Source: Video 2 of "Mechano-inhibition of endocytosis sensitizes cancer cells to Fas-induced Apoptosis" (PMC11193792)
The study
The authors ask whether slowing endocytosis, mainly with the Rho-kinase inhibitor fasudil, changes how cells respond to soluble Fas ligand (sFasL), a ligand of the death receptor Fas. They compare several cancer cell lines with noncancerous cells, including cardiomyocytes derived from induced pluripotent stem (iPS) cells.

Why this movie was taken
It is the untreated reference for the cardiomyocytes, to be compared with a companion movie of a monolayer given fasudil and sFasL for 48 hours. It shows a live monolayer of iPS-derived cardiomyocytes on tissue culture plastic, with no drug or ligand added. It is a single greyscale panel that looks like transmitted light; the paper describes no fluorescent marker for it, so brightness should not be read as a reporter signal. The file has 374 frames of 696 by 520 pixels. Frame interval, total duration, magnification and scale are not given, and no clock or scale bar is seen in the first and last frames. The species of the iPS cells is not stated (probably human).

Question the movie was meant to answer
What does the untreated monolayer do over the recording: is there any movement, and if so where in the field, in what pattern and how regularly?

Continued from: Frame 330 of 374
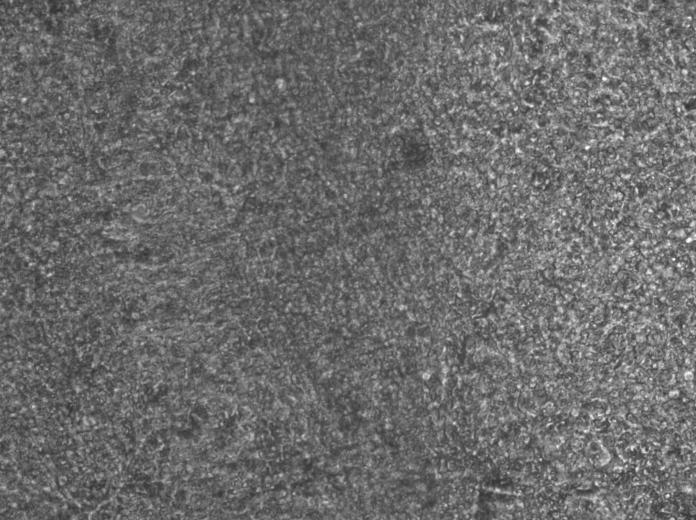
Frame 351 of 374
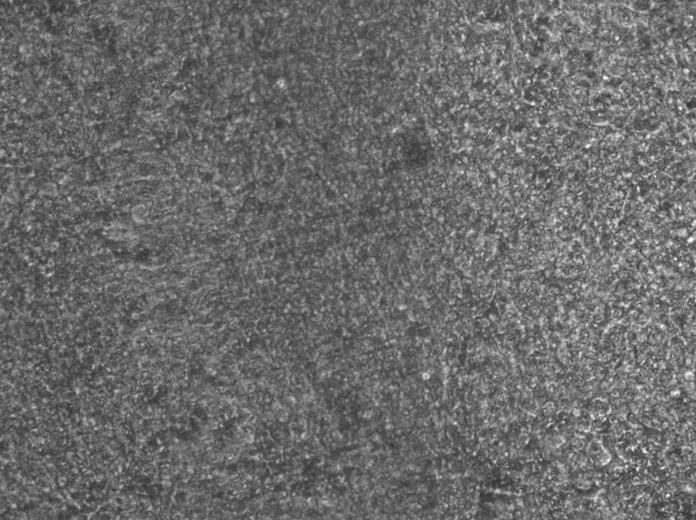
The cardiomyocytes finish the beat that began at frame 316. Granules in the more refractile half stay displaced towards the smoother half until about frame 339, with most of the sheet up to about 0.6% smaller than at rest. From frame 340 to 347 they swing back, and around frames 343 to 346 texture outside the refractile corner is briefly about 0.3% more spread than at rest. The movement fades until the sheet is almost still by frame 351.

This ending takes about a dozen frames and unfolds smoothly, without the abrupt steps seen in several earlier beats. It shows that the closing movement is a gradual relaxation and that the earlier leaps were probably gaps in the recording. No extra beat is needed: the corner never shortens strongly, and the step falls at the end of the beat as before. The order suggests that the corner relaxes first, then the cells around it, with small patches letting go last as calcium is cleared and crossbridges detach. Late activation of some patches would look similar.

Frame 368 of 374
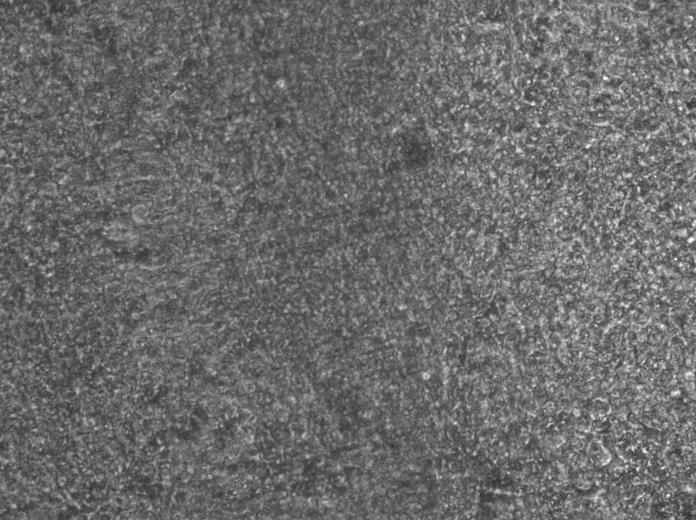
The cardiomyocytes stay mechanically at rest. From frame 351 to 368, bright granules and a rounded cell outline in the more refractile half hold their positions, as do landmarks near the middle and the curved, aligned texture in the smoother half. A last, very small creep fades in the first few frames, and later changes are no larger than the flicker between neighbouring frames. The cells have therefore returned to resting length after the beat that began at frame 316.

Fifty-two frames have passed since that onset, within the earlier intervals of 51 to 56. Those counts are a little short, because frames seem to be missing from several beats, whereas this one was recorded almost without gaps. A somewhat longer count before the next beat is therefore expected. The pacemaking cells may be approaching threshold, but no depolarisation is visible here. Overall, the untreated sheet remains confluent and shows small contractions that repeat regularly, separated by rests of about 22 to 26 frames.

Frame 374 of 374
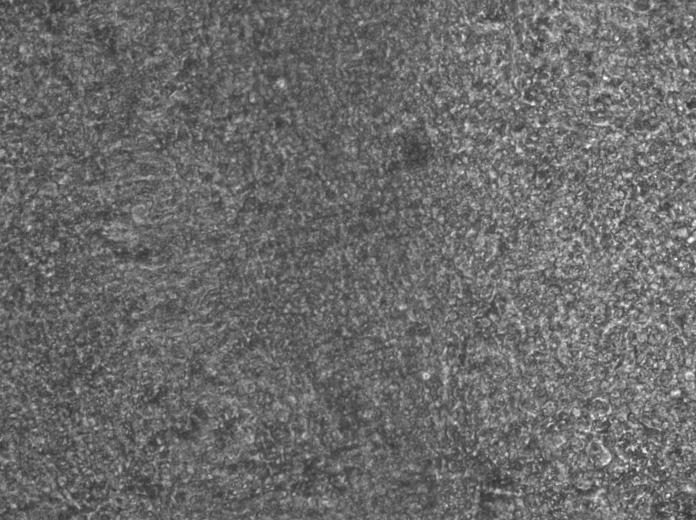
The cardiomyocytes end the recording at mechanical rest. From frame 368 to 374 the bright granules, the rounded cell outline and nearby arcs in the more refractile half keep their positions, as do the curved streaks in the smoother half, so no new contraction has begun. By frame 374, 58 frames have passed since the onset at frame 316. That is slightly more than the earlier intervals of 51 to 56 frames, but those are shortened by frames that seem to be missing. Allowing for the gaps, the earlier beats are about 58 to 63 frames apart, so the next beat was about due and the pause does not show that the pacemaker has stopped.

Across the movie, the untreated sheet stays confluent. It starts six contractions, at frames 47, 102, 154, 205, 261 and 316, and the first 20 frames hold the end of an earlier one. Each begins with strong shortening in one corner of the refractile half, followed by a weaker shortening of the rest of the sheet. The near-identical repeats fit spontaneous, electrically coupled beating. Without a frame interval, none of this converts to a beating rate.

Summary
The untreated cardiomyocytes form an intact, confluent sheet that contracts repeatedly and returns almost exactly to rest. Probably, a spontaneous depolarisation spreads through gap junctions, calcium release engages crossbridges, and calcium removal plus elastic recoil restores cell length.

Contractions begin at frames 47, 102, 154, 205, 261 and 316; frames 1 to about 20 hold the end of an earlier beat. Each beat has the same sequence. In about five frames, one corner of the more refractile half shortens by about 3% in area and stretches the rest of the sheet by about half a percent. The corner then releases. About 13 frames after onset, granules pass through their resting position and go on towards the smoother half, while most of the sheet becomes about 0.6% smaller than at rest. A last swing, with a brief slight stretch, brings the cells back to rest 30 to 35 frames after onset where the recording is nearly unbroken. The sheet then lies still for about 22 to 26 frames.

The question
Yes, the monolayer moves, in a repeating beat. Six contractions start within the recording, 51 to 56 frames apart. Several relaxations, and the rise at frame 262, contain single-frame leaps that take several frames in other beats, most clearly at frames 112, 174 to 176 and 262, so frames are probably missing. Allowing for them, the intervals are about 58 to 63 frames, and the rhythm is nearly regular. No seventh onset is seen by frame 374, 58 frames after the last, as expected.

The whole field takes part. Movement at the peak is about twice as large in the refractile half as in the smoother half, although part of the smoother half's edge also moves strongly. Most strongly moving regions rise within about a frame of each other, so no wave or origin is resolved, and the rate in real time is unknown. The fasudil and sFasL companion also moves rhythmically, about every 25 frames, but without frame intervals the two rates cannot be compared.

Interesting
1. The corner and the rest of the sheet shorten at different times in each beat. I think all cells are activated together, the stronger corner stretches its neighbours, and they shorten once it relaxes. I am sure of the sequence but only moderately sure of the cause; late activation, or pull from outside the field, could do the same. In other iPS-derived cardiomyocyte sheets, contraction started at several sites although excitation spread from one, and the central region may have been passively stretched (PMC7511828). Calcium or voltage imaging with displacement mapping of the same field would separate these.

2. The displacement pattern is nearly identical in all six beats, and the cycle is nearly constant, suggesting that one dominant pacemaker drives this area. I am fairly sure of the regularity, less so of the exact spread, because the missing frames are estimated and gaps during rest would be invisible. Video with time stamps and a multielectrode array would settle the rate and locate the source, and ivabradine would test the role of funny current.

3. One corner pulls harder than the rest of the field. Thickness, adhesion, myofibril content or the share of non-muscle cells could differ. I am sure of the local shortening but not of its cause. Displacement mapping, followed by troponin, vimentin and connexin-43 staining of the same field, would separate these.

